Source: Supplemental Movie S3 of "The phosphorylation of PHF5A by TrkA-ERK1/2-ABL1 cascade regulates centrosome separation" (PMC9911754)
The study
The authors study phosphorylation of the splicing factor PHF5A at tyrosine 36, its link to the kinases TrkA and ABL1, and what it does at the centrosome, in human cell lines and in Shh-type medulloblastoma.

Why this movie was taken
It is one of four movies (S1-S4) cited together for live medulloblastoma cells filmed with kinase inhibitors: low-dose dasatinib (ABL1) or taletrectinib (TrkA). The cells are most likely Daoy, a human Shh-type medulloblastoma line, stably overexpressing EGFP-CETN2 (green; centrin-2 fused to EGFP), the line the methods give for live migration imaging. There is one panel and no label, clock or scale bar in the frames seen. The caption gives only the movie number, so it is unsure whether this is an untreated control or which inhibitor and dose was used. The methods state one image every 10 min for 24 h on a spinning-disk system, but a related figure legend says every 5 min, so the timing of this file is unsure. Scale not stated.

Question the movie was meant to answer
How do these cells move and divide over the recording under this condition (untreated or inhibitor-treated)?

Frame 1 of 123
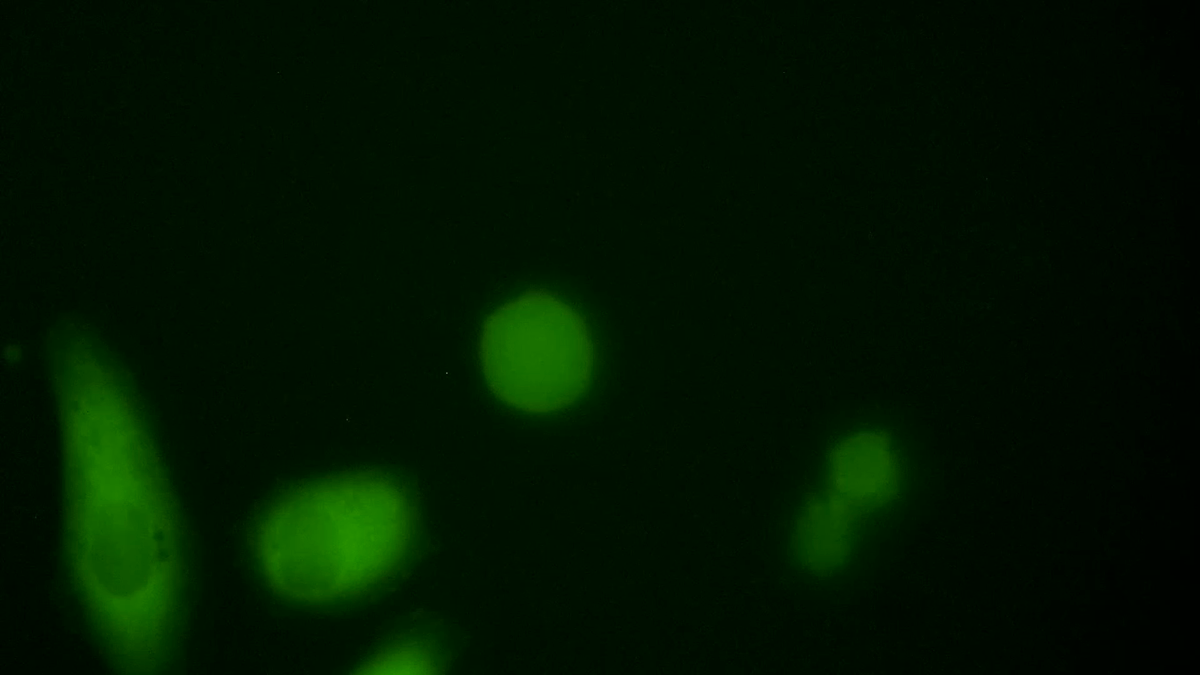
These are probably Daoy medulloblastoma cells carrying EGFP-centrin-2. Centrin-2 is a small calcium-binding protein of the centrioles, but most of it is soluble, and overexpression adds to that pool. No centriole spots stand out here, so the reporter serves mainly as a cell filler showing shape, nuclear outline and rounding. Crawling cells of this kind push out actin-rich protrusions, grip the substrate and pull in the rear, while the centrosome organises the microtubules that help keep them polarised. To divide, they let go, round up, and build a spindle between duplicated centrosomes. ABL1 and TrkA signalling can feed into both programmes, and the experiment asks how cells move and divide when one may be inhibited; this file's treatment is unknown.

At the start the sparse cells are in different states. One is spread and elongated, with a dimmer oval nucleus and small dark vacuole-like spots beside it, so it is in interphase and polarised along one axis. Its neighbour is compact, its nucleus off to one side, and looks less spread. A third is a smooth sphere with no nuclear outline, as expected in mitosis after nuclear envelope breakdown, though a poorly attached or dying cell could look the same. Two small, dim, touching bodies may be recent daughters or a fragmenting cell.

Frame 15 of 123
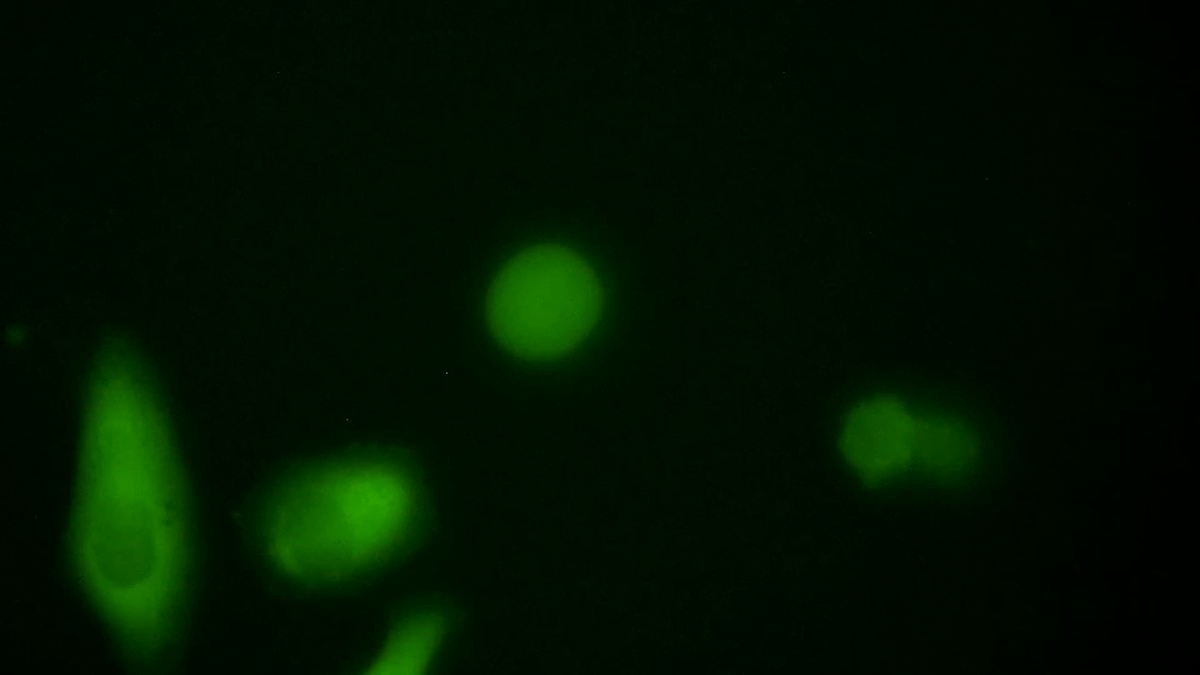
The cells hold their states, with small shape changes but little net migration and no division. The sphere stays smooth and unfurrowed, with no visible nucleus. Because every fifth image is a repeat, that spans about 55 or 110 min, depending on the frame interval; unperturbed human cells often finish mitosis in about an hour (HeLa median 52 min, PMC3180452). It could be a mitotic arrest or delay, but a non-mitotic, detached cell now looks at least as likely, because it slides further than its neighbours' shared slight drift. It also widens by about a fifth in area around frame 9 and then returns, dimming slightly while its edge stays as sharp. That fits a brief flattening better than a loss of focus, and a stiff mitotic cortex would resist it.

The small pair tumbles: the dimmer body swings around its partner, while the brighter one's outline turns lumpy and shifts between frames. Such blebbing, where contractile cortex lets membrane bulge, fits weakly attached, dying cells better than daughters respreading, though early post-mitotic blebbing remains possible.

The elongated cell keeps its nucleus and long axis, but its tapered end straightens and shortens late, probably partial retraction. The compact cell remains rounded up around its off-centre nucleus.

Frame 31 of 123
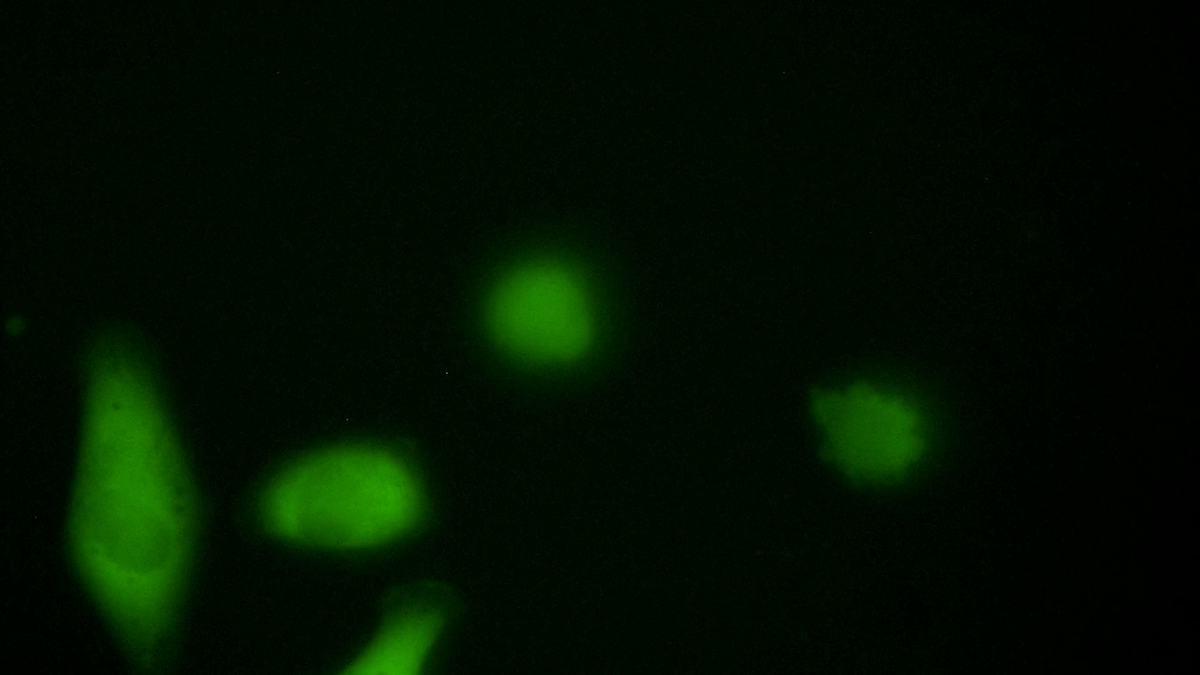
The cells still change shape more than they travel, and none divides. The cell at the lower edge shows the clearest sign of motile activity: a thin, dim fan now caps its tip, probably a lamellipodium or ruffle pushed out by branched actin, though its body has not followed.

The sphere has remained rounded without a furrow for about 2 or 4 h, too long for typical unperturbed mitosis. It becomes about a fifth smaller in area and gradually angular, suggesting uneven cortical tension or local adhesion; mitotic delay, poor attachment and early death all remain possible, and its softer edge is probably defocus.

In the small pair, the brighter body develops many blunt projections that change between frames, consistent with sustained actomyosin-driven blebbing. Its partner becomes hidden behind or merged with it, so fusion cannot be claimed. This persistence further weakens the idea of daughters respreading.

The compact cell turns its long axis late and its nuclear outline fades, probably through thickening or focus rather than mitotic entry, since some internal boundary remains. The elongated cell stays in interphase.

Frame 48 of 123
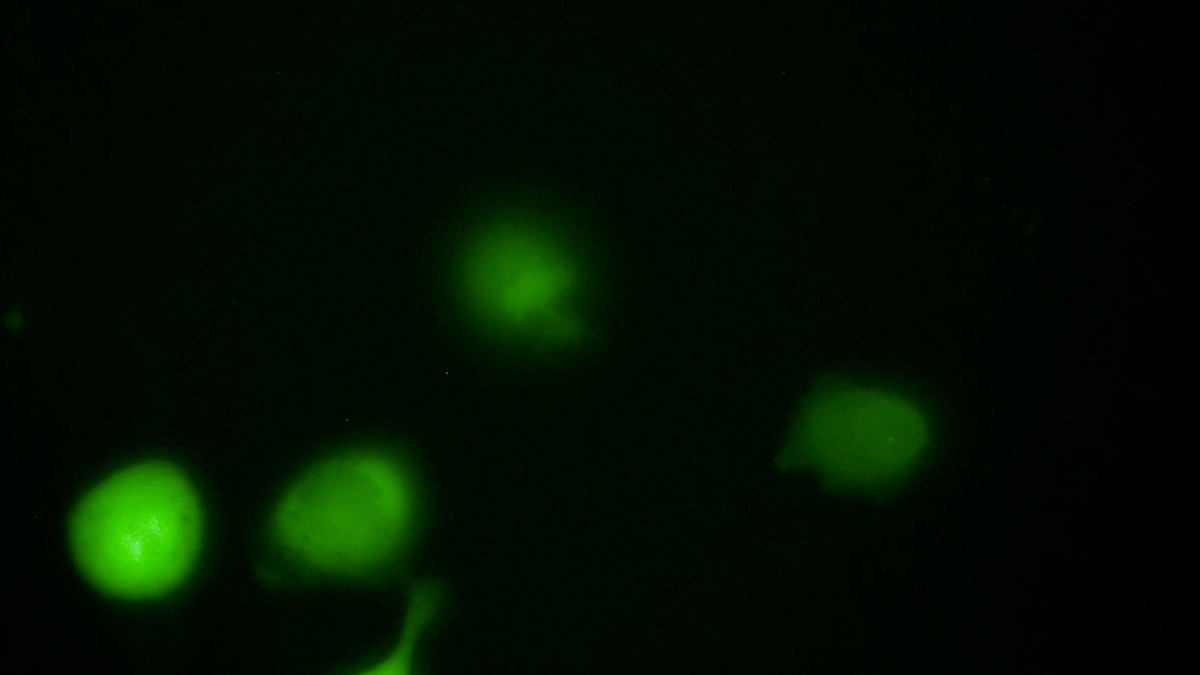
The elongated cell is probably entering mitosis. It first draws in its long ends and stays spindle-shaped through frame 44, then collapses by frame 46, within about 10 or 20 min, into a bright, rounded body and loses its nuclear outline. That fits adhesion loss, a stiffening actomyosin cortex and nuclear envelope breakdown. Its total reporter signal hardly changes during the collapse, so the brightening comes from the cell thickening, not from new EGFP-centrin-2. The central bright patch may be saturation, so it cannot be read as spindle poles.

The small blebbing body now spreads into a larger, smoother cell with a pointed protrusion. This weakens my leaning toward death: it is adhering, and a respreading daughter is possible again. It carries no less reporter than the original pair did, so the partner lies against it, has fused with it or was a lobe of the same cell. By frame 48 a single point of EGFP-centrin-2 stands out inside it, the first candidate for a centriole pair in this field.

The compact cell extends small ruffles along its lower edge and its nuclear outline returns, supporting interphase. Below it, the lower cell thins to a narrow stalk with its tip still in place, probably withdrawing from an anchored process. The long-rounded sphere puts out a small foot without dividing, suggesting attachment, though it is blurring out of focus.

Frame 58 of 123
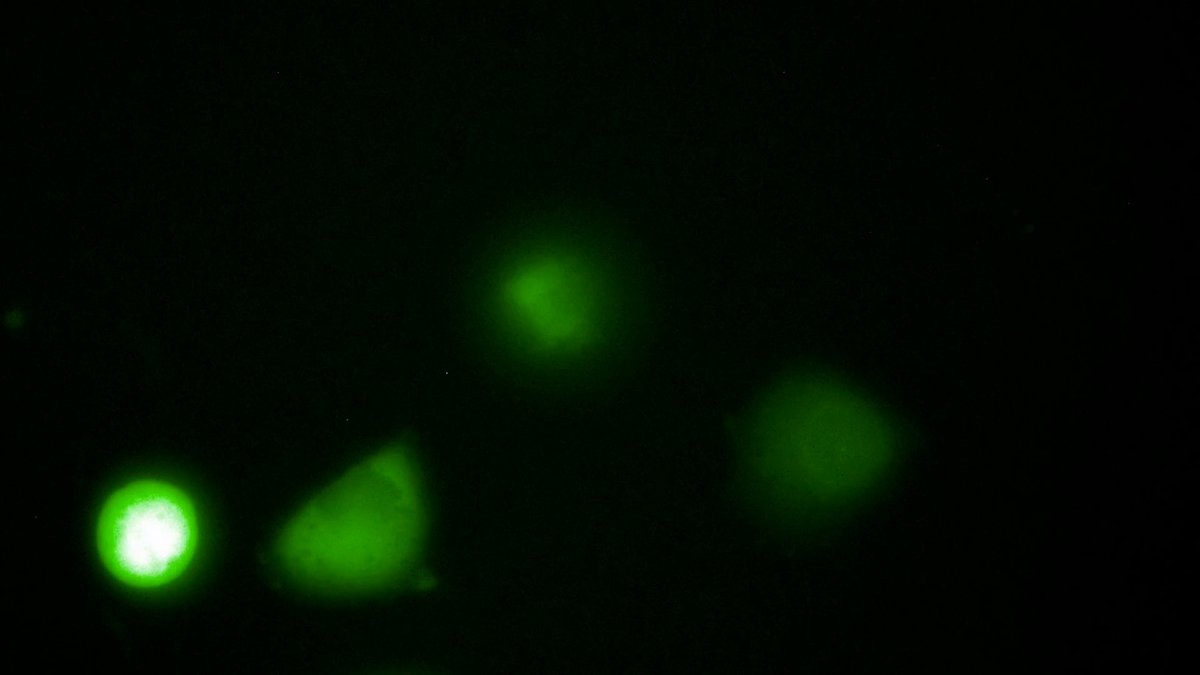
The elongated cell of the early frames keeps rounding up and is now a compact sphere, its footprint about a quarter smaller in area than at frame 48. Its EGFP-centrin-2 signal grows steadily more intense as the footprint shrinks while the total stays nearly constant, which fits the cell growing taller under cortical tension; the saturated centre hides any chromosomes or spindle poles. No furrow forms, so mitosis remains probable but unproven, and this gradual contraction over 40 or 80 min could also be detachment or early death.

The compact cell turns from oval to triangular, drawing out a pointed corner and keeping a small ruffle at another, so it pulls against several adhesions without choosing one front. The lower cell withdraws its stalk, the tip now leaving too, as expected when its last anchorage releases. The formerly blebbing cell broadens and dims as it flattens, though defocus contributes, so it is still respreading. The single point inside it travels with the cell, fading when it leaves focus, which makes it very probably the centrioles of an interphase centrosome. The long-rounded cell stays undivided, its foot varying.

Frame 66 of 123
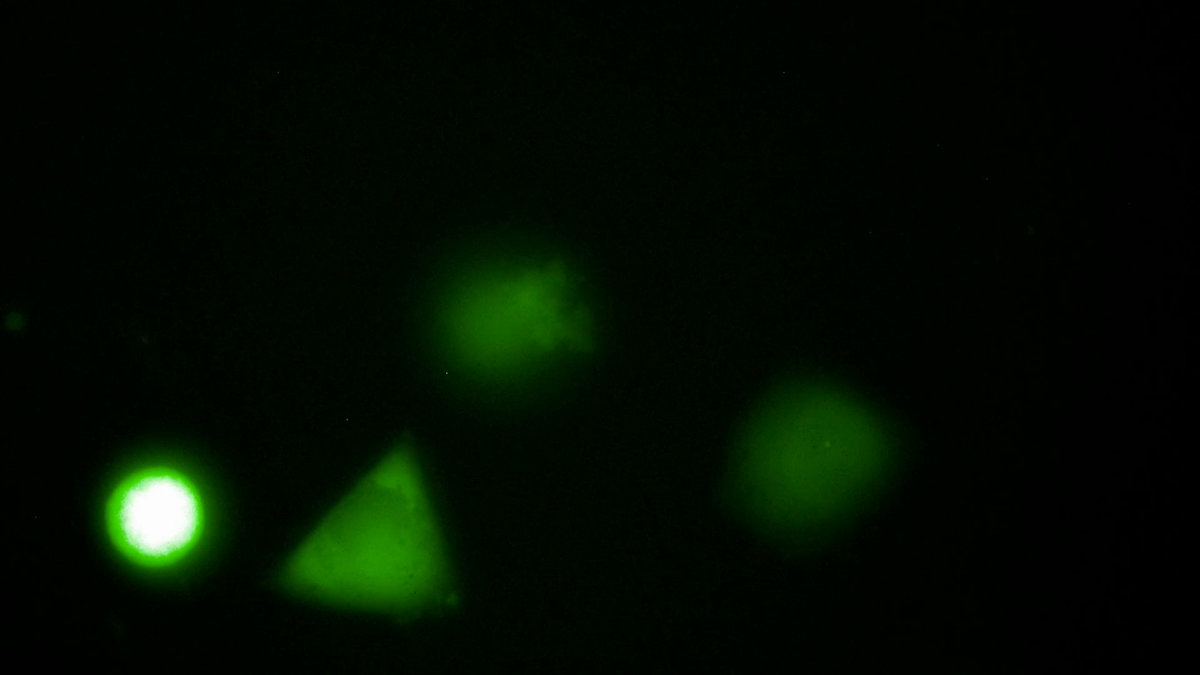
The compact cell is spreading, with its tension now held at three anchored corners. Its rounded lower side extends into a broad base and its flanks straighten, as expected when actomyosin bundles pull between adhesions. A faint curved boundary below the brighter cytoplasm at the apex probably marks the nucleus, supporting interphase; the cell reshapes without crawling.

The long-rounded cell also appears to be attaching. Its foot becomes a ragged, lobed edge within the first few frames and then persists, sharper than the blurred body, so it probably grips a different plane from the raised cell mass. After about 4.5 or 8.5 h undivided, simple mitosis is very unlikely.

The bright sphere shrinks slightly and its saturated core fills out, consistent with continued compaction. It has shown no furrow since it rounded at frame 46 (80 or 160 min), which weakens normal mitosis; mitotic delay, detachment and early death remain open. The formerly blebbing cell loses its small side points but stays broad and dim.

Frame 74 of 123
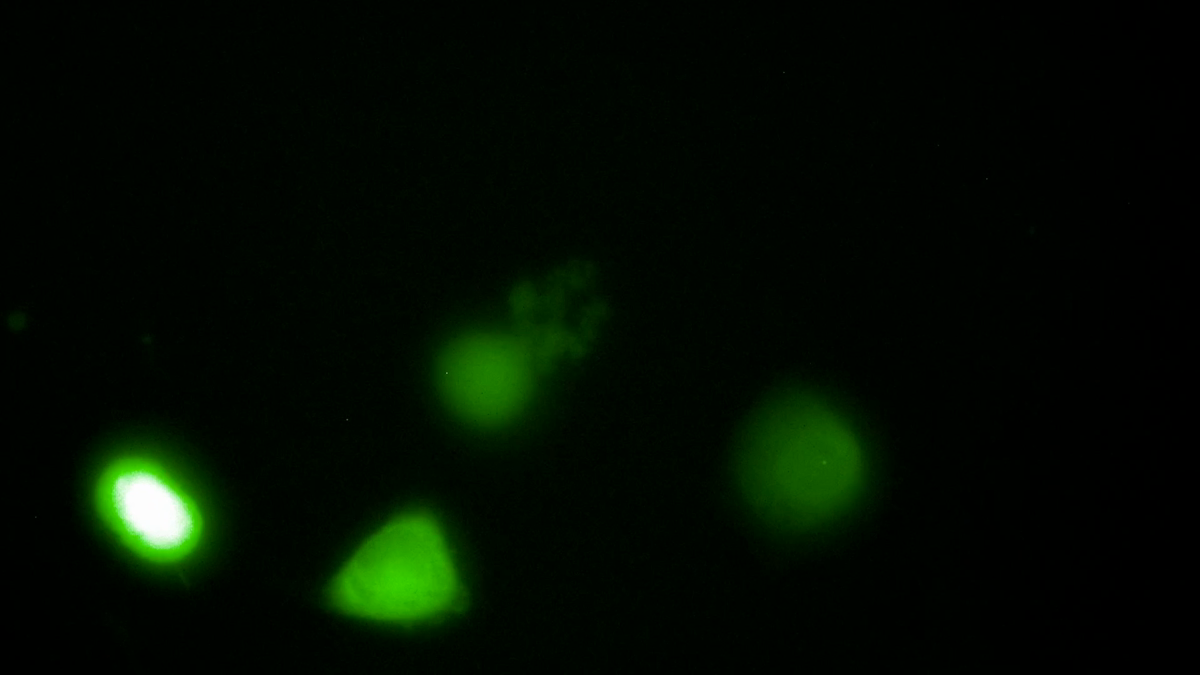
The bright sphere breaks its symmetry, reviving the case for mitosis. Round through frame 71 and barely oval at 73, it is clearly elongated by 74, as expected when anaphase spindle elongation and cortical relaxation at the poles stretch a dividing cell. No furrow is visible and saturation hides the chromosomes, so respreading or a change in a dying cell remains possible. If this is anaphase, rounding to elongation took about 110 or 220 min, a delayed mitosis.

The triangular cell gives up its anchorages in sequence: its far lower corner draws in first, then the apex collapses after frame 71. It brightens as it thickens; this is contraction, not yet clearly mitotic rounding.

The long-rounded cell's body pulls into a smaller sphere away from its lobed edge, which stays put and resolves into dim beads. These could be blebs or anchored remnants; shedding or early death now rivals my reading of attachment. The formerly blebbing cell withdraws its margins and rounds, reversing its spreading.

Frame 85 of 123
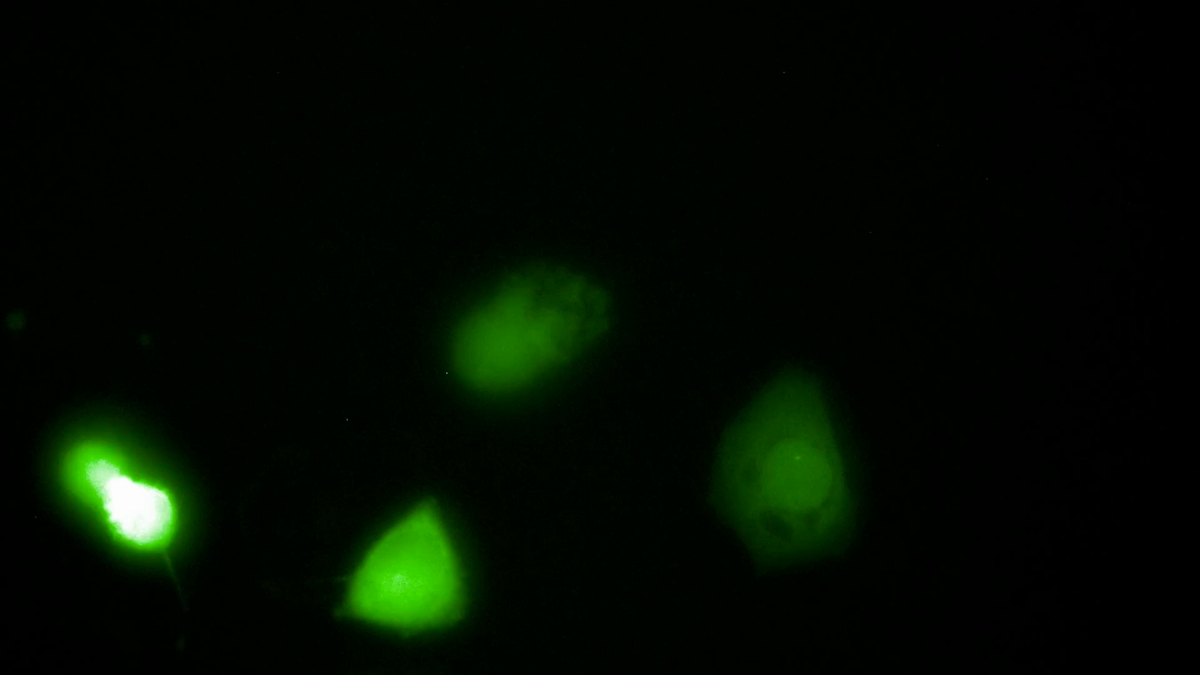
The bright sphere divides, confirming it was mitotic: at frame 75 two daughters of comparable size already lie side by side, so the furrow formed and closed within about 5 or 10 min of the elongation at frame 74. Rounding to division took about 115 or 230 min, a prolonged mitosis whose cause this movie cannot show. The daughters spread at once with pointed edges, then draw in and become bright spheres by frame 81, losing their early adhesion. At frame 85 they overlap, and one has a lumpy outline and a thin trailing fibre. One may be climbing over the other; failed abscission with re-merging, or blebbing before death, is also possible, and saturation hides the boundary.

The formerly blebbing cell respreads, and a round nucleus with nearby vacuoles emerges, its single centriole point lying over the nucleus, so it is a living interphase cell. The long-rounded cell's body merges with its beaded lobe into one oval, arguing against shed remnants. The triangular cell re-forms a sharp apex, regaining anchorage rather than entering mitosis.

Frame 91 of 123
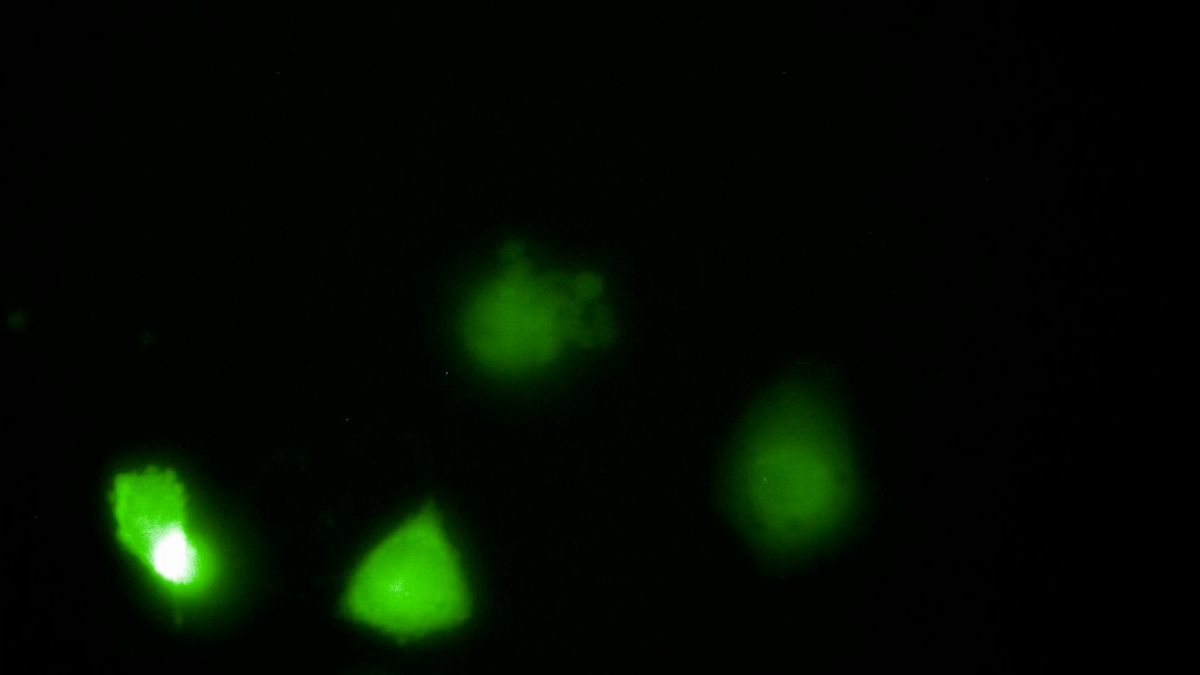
The two daughters probably remain separate but pile up. At frame 85 one sits blurred beside its sharply focused sister; by 88 they form a single bright sphere, and by 91 a lumpy, adherent-looking sheet emerges on one side while the blurred glow lies on the other. That fits a raised, poorly attached daughter rolling across its sister, with the brightest area where their soluble EGFP-centrin-2 overlaps. Furrow regression into one binucleate cell, then partial respreading, remains possible. The sheet's beaded margin suggests cortical blebbing, so its survival is uncertain; the thin fibre below probably remains as a retraction fibre.

The long-rounded cell's lobed edge separates into distinct round blebs, some bulging well beyond the body by 91. This weakens my reading of attachment and makes early death more likely, though living cells also bleb.

The triangular cell holds its anchored shape without crawling. The formerly blebbing cell keeps its nucleus, but its corners and vacuoles blur at 91, from thickening or defocus.

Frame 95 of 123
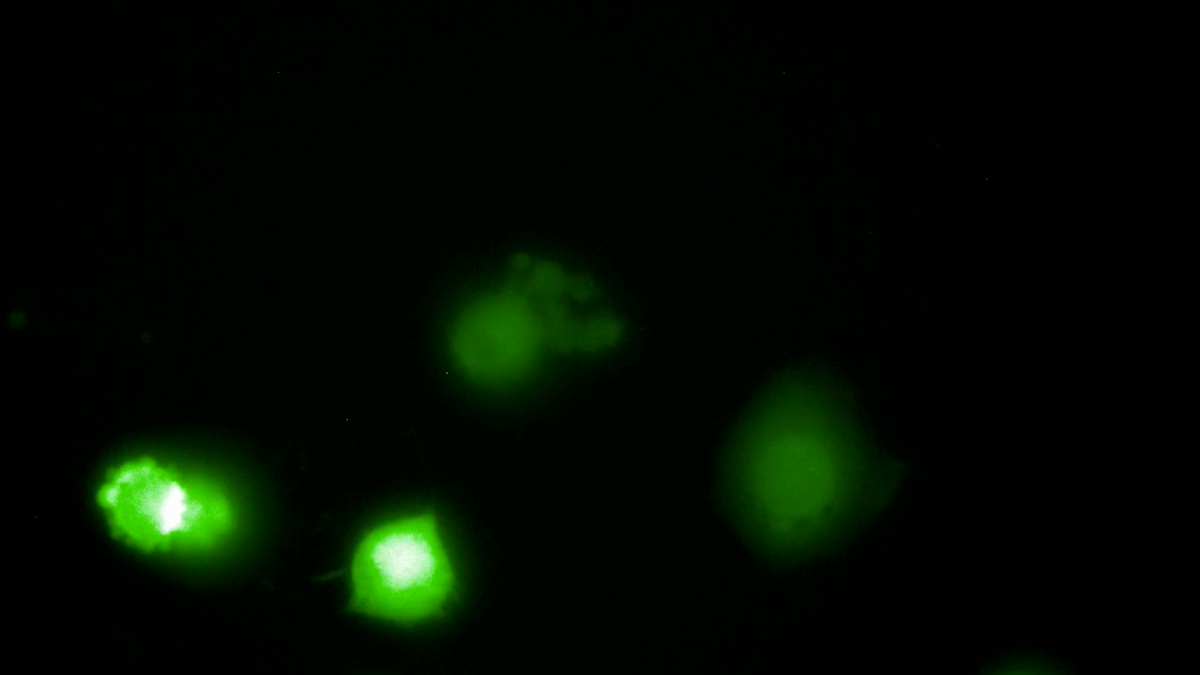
The triangular cell abruptly contracts, possibly beginning mitotic rounding. Its margin turns ragged at frame 94, then by 95 the footprint shrinks and the centre brightens as the cell thickens, leaving two sharp corners and a thin lateral fibre, probably a retraction fibre still gripping the substrate. This takes about 10 or 20 min, but the same cell contracted and respread earlier, and saturation hides its nucleus, so mitosis is unproven.

The daughters stack into one bright mass at 93, then by 95 a blurred body emerges beside a focused, beaded one, with the brightest band where they overlap. This favours separate, poorly attached sisters rolling over each other rather than a regressed furrow. The focused one still blebs.

The long-rounded cell's body compacts while its blebs gather into a persistent cluster on one side, keeping early death likely. The formerly blebbing cell keeps its nucleus and extends a thin pointed lamella, so it remains adherent and motile. Another cell edges into view at the lower border.

